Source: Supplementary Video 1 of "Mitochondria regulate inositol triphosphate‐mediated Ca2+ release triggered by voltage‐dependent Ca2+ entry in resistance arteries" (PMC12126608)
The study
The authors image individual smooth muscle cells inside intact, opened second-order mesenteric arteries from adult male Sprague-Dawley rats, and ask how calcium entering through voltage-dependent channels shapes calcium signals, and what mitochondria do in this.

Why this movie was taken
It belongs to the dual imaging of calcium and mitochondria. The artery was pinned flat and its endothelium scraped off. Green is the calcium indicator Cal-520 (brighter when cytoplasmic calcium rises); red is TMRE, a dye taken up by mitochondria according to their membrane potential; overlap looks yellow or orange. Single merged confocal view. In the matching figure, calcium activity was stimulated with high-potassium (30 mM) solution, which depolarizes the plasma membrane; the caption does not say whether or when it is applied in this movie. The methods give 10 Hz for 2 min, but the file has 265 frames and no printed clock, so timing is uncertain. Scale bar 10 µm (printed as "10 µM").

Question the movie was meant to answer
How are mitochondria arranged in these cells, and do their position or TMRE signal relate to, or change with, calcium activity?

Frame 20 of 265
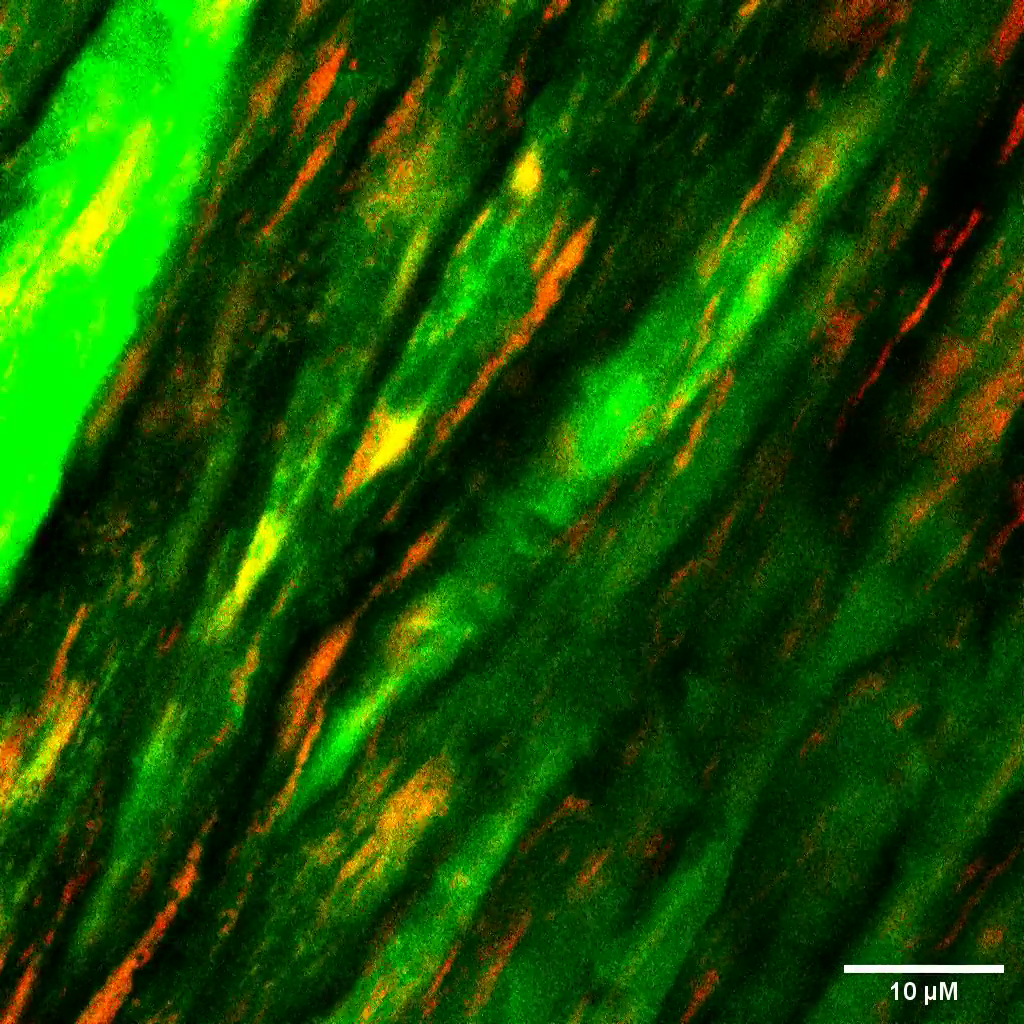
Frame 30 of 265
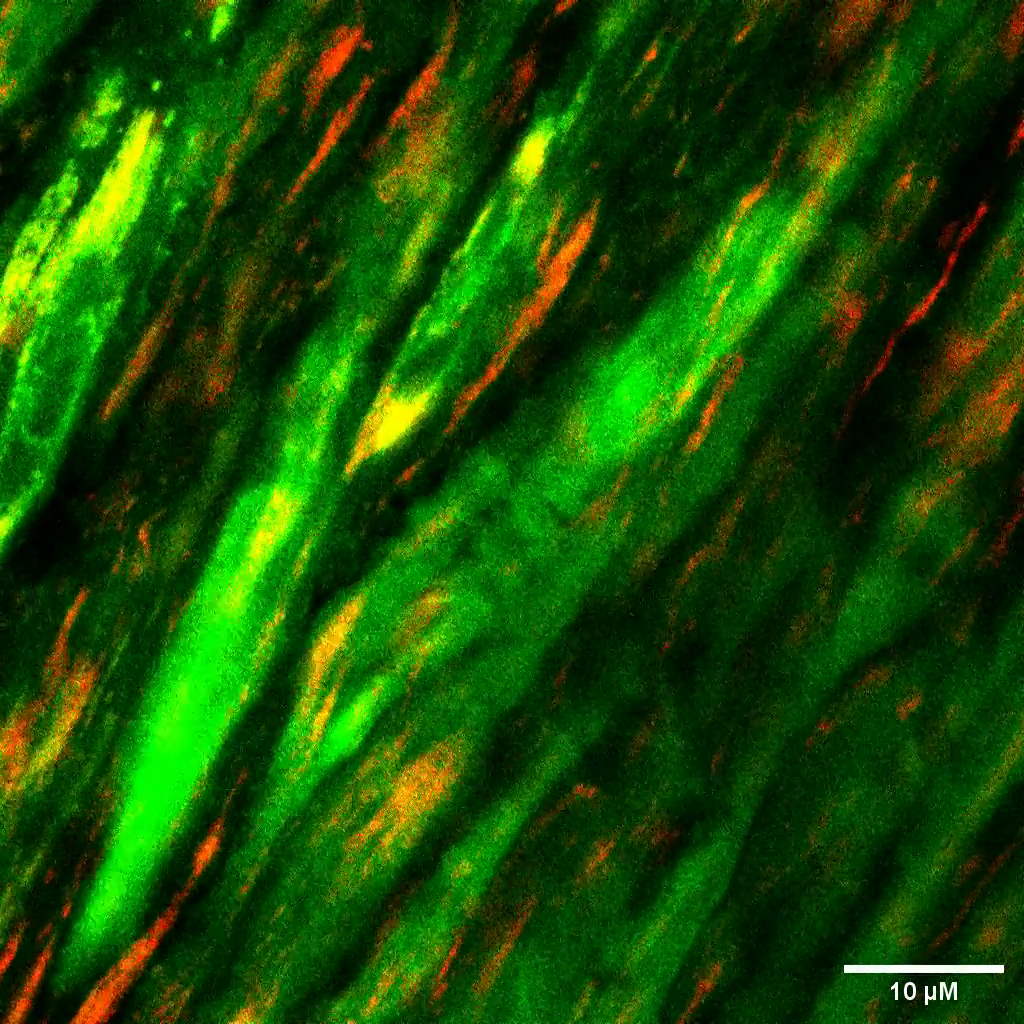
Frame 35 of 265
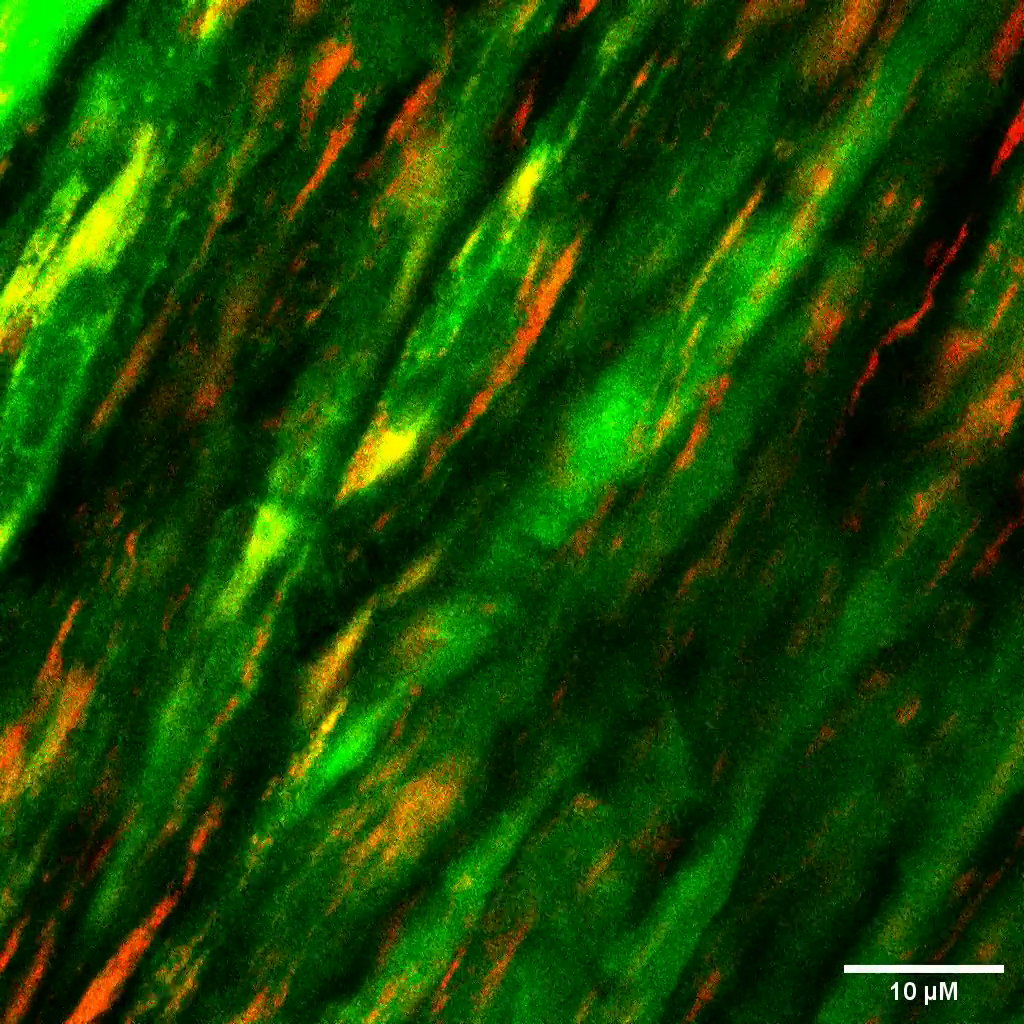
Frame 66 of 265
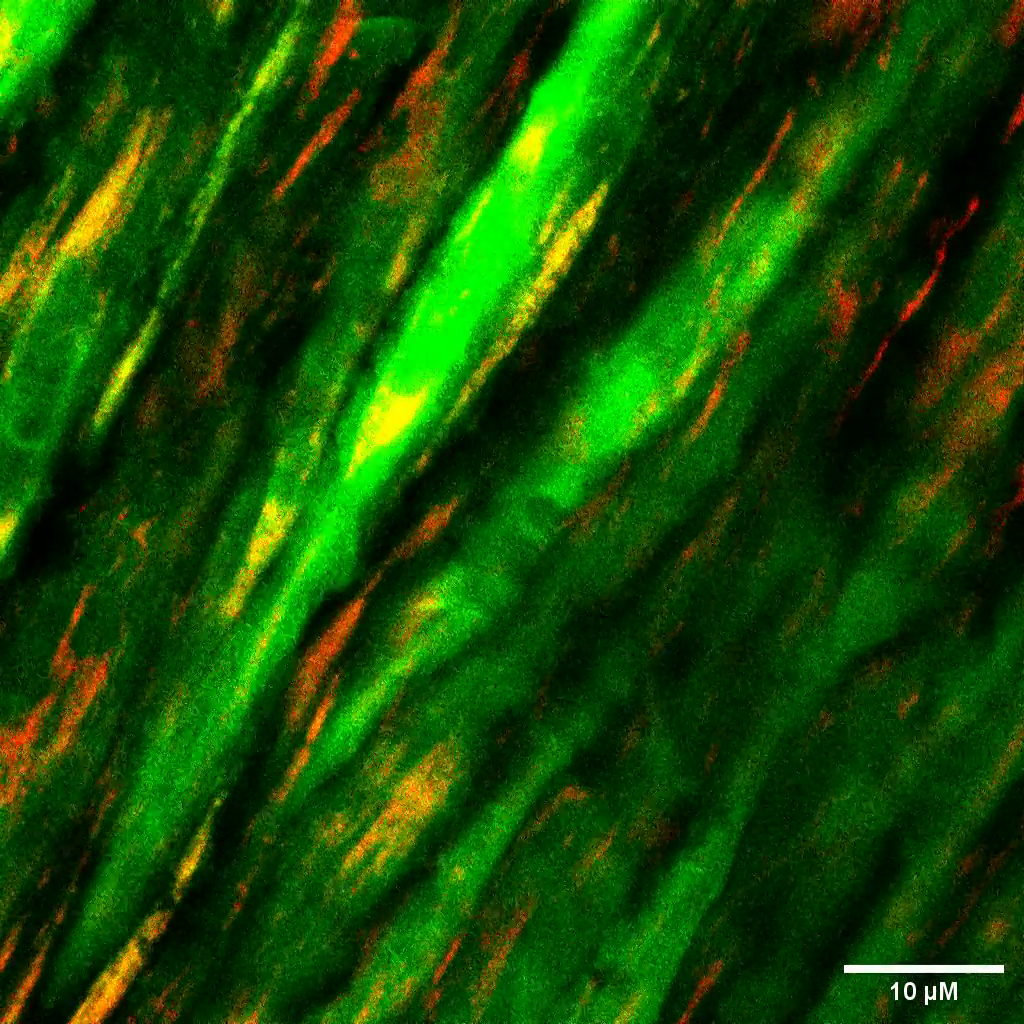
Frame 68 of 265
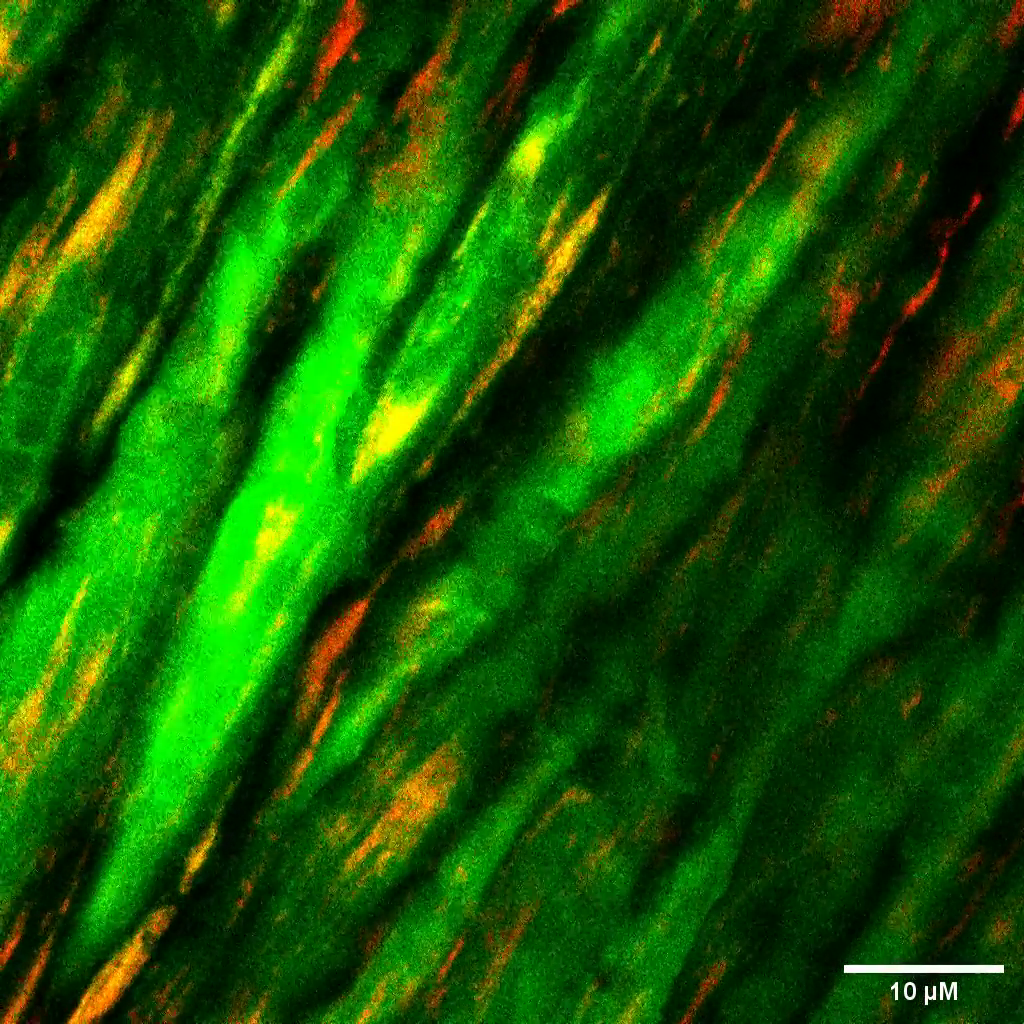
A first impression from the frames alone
Mitochondrial retention time differs by cell and may scale with the interval between firings. Seen: the wave cell, whose cluster retains little after its smaller waves, fires at mostly short intervals (about 20-48 frames). Cells whose strands hold Cal-520 long fire more rarely: the narrow upper-left cell at about 45, 178 and 235, and the narrow cell beside the broad cell at about 87, 164 and 211. The upper-left strand refires at 235 soon after its signal had decayed by about 228. Inference: mitochondrial unloading, or a shared store-refilling step it feeds, could set when a cell can fire again. There are few events per cell, and surge size and dye content are confounders.

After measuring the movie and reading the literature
Mitochondrial calcium lingers; no firm firing-interval link
In many of these artery muscle cells the calcium dye over the mitochondria stays bright long after a surge has left the rest of the cell, but how slowly it fades did not predict how long the cell waited before firing again.

Two limits come first. There is one movie, and nothing in it blocks mitochondrial uptake or efflux. Cause is therefore untested, and nothing below extends beyond the counted cells of this field.

When a surge ends in these artery muscle cells, the cytosol falls to half within 1-3 frames. Over the mitochondria the green often lingers. In 23 of 39 surges it stayed up and matched the TMRE image better than a shifted copy of that image. In the two narrow cells and the lower-left edge cell this held for all 11 surges; in the wave cell for only 1 of 7, and that one reflects falling cytosol. The likeliest reading, inferred, is dye inside mitochondria reporting slow calcium clearance. Usable decay constants are about 8-34 frames with one slow outlier. If Fig. 5A's 1-min bar is right, that is tens of seconds.

The first reader proposed that retention time differs by cell and scales with the interval. Firing counts partly hold: the wave cell fires every 20-49 frames and the narrow upper-left cell at 46, 181 and 238. The narrow cell beside the broad cell has a missed firing at 31, so its intervals are 48-76, and the strongly retaining edge cell fires every 36-61.

Retention time did not differ detectably between cells (p 0.37). Nor did it predict the next interval: rho 0.20, p 0.48 over 14 intervals from 5 cells, 0.13 within cells, and 0.00 or 0.35 when refitted with tight or loose masks. In two cells the order reverses from event to event. A fixed-lag measure changes sign with the mask.

Some results point the other way. Half-time gave rho 0.46, falling to p 0.08 once its built-in limit is allowed for. Without the wave cell, loose masks give 0.40-0.58. The size, not the duration, of retention rises with mean interval across 9 cells (rho 0.53, p 0.14), and reaches 0.83 if one cell is dropped after the fact. Short intervals and saturation could produce that by shrinking measured retention. A weak link is open; a tight one is unlikely (simulation).

The source paper shows immobile clusters and steady TMRE, and oscillations that need polarised mitochondria. I found no mention of lingering green or of intervals. The nearest paper I opened, on HeLa cells, already holds that slower mitochondrial efflux delays the next spike; sinoatrial cells show the opposite.

Verdict: lingering mitochondrial signal is real in many of these surges and ordinary in kind; scaling of its duration with interval is not supported.

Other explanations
(a) Unloading times refiring (first reader). For: positive by-cell size trend; half-time rho 0.46; D, E and H mostly refire 3-5 tau after a surge; efflux block slows oscillations in other cells. Against: no tau relation; C and E reverse; sign changes with the mask; near-floor signal is automatic after a long wait. About 15%. 
(b) Short intervals make retention look small. In A and J the signal may not clear before the next surge and A saturates, so the pre-surge baseline is raised and the measured rise shrinks. Would produce the size trend in a check with causation reversed. For: A's cluster stays high throughout. Against: J does not look saturated (19% at peak). About 45% as an explanation of that trend. 
(c) Surge size, dye content and focus differ by cell. A-tau rho 0.35, p 0.23. About 40% as a contributor. 
(d) Cumulative refractoriness or chance at IP3 receptors sets intervals: H 41, 78, 107. Against: no steady lengthening in D or E. About 50% as a contributor. 
(e) Movement or focus creates the lingering green: movement is real and distorts C's first decay, but shifted-TMRE controls fail to match in 23 events. About 7%. 
(f) Colour bleed-through: does not give a decaying green on steady red. Under 5%.

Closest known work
PMC4725975 (opened), nearest: HeLa cells and model. Matrix calcium decays between spikes without full recovery; less efflux lengthens the period by delayed IP3-receptor priming. Same idea as the first reader's; differs in cell type and in testing by model and perturbation. Left as new: only that TMRE-shaped green lingers after surges in intact rat mesenteric artery, in one movie. 
PMC13128011 (opened): A549 cells, CGP-37157 raises matrix calcium and lowers oscillation frequency. 
PMC3362629 (opened): rabbit sinoatrial cells, CGP-37157 shortens cycle length to 89%, the opposite direction. 
PMC10754692 (opened): intervals lengthen by store depletion and slow refilling, no mitochondria needed. 
PMC12126603 (opened): editorial on the source paper; calls the mechanism far from clear and does not report this relation. 
PMC3000661: not available, not read.

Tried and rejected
Rigid registration: 65 of 265 frames gave implausible shifts, so the mitochondrial mask was re-chosen from TMRE in each frame. Fixed masks are movement-contaminated in I and K. First correlation with poor fits included (rho -0.09, n=19) replaced by quality-filtered fits. Retained amplitude against interval (rho 0.47, p 0.04) not used as evidence: its baseline is just before the next firing, so longer intervals inflate it. K as a counter-case (114 frames without retention): withdrawn, since one of its two surges passes the retention test and few of its mitochondria are in plane (5 pixels). 'Retention time differs by cell' dropped after Kruskal-Wallis p 0.37. The fit recovers known tau of 6-25 frames, less well at 50.

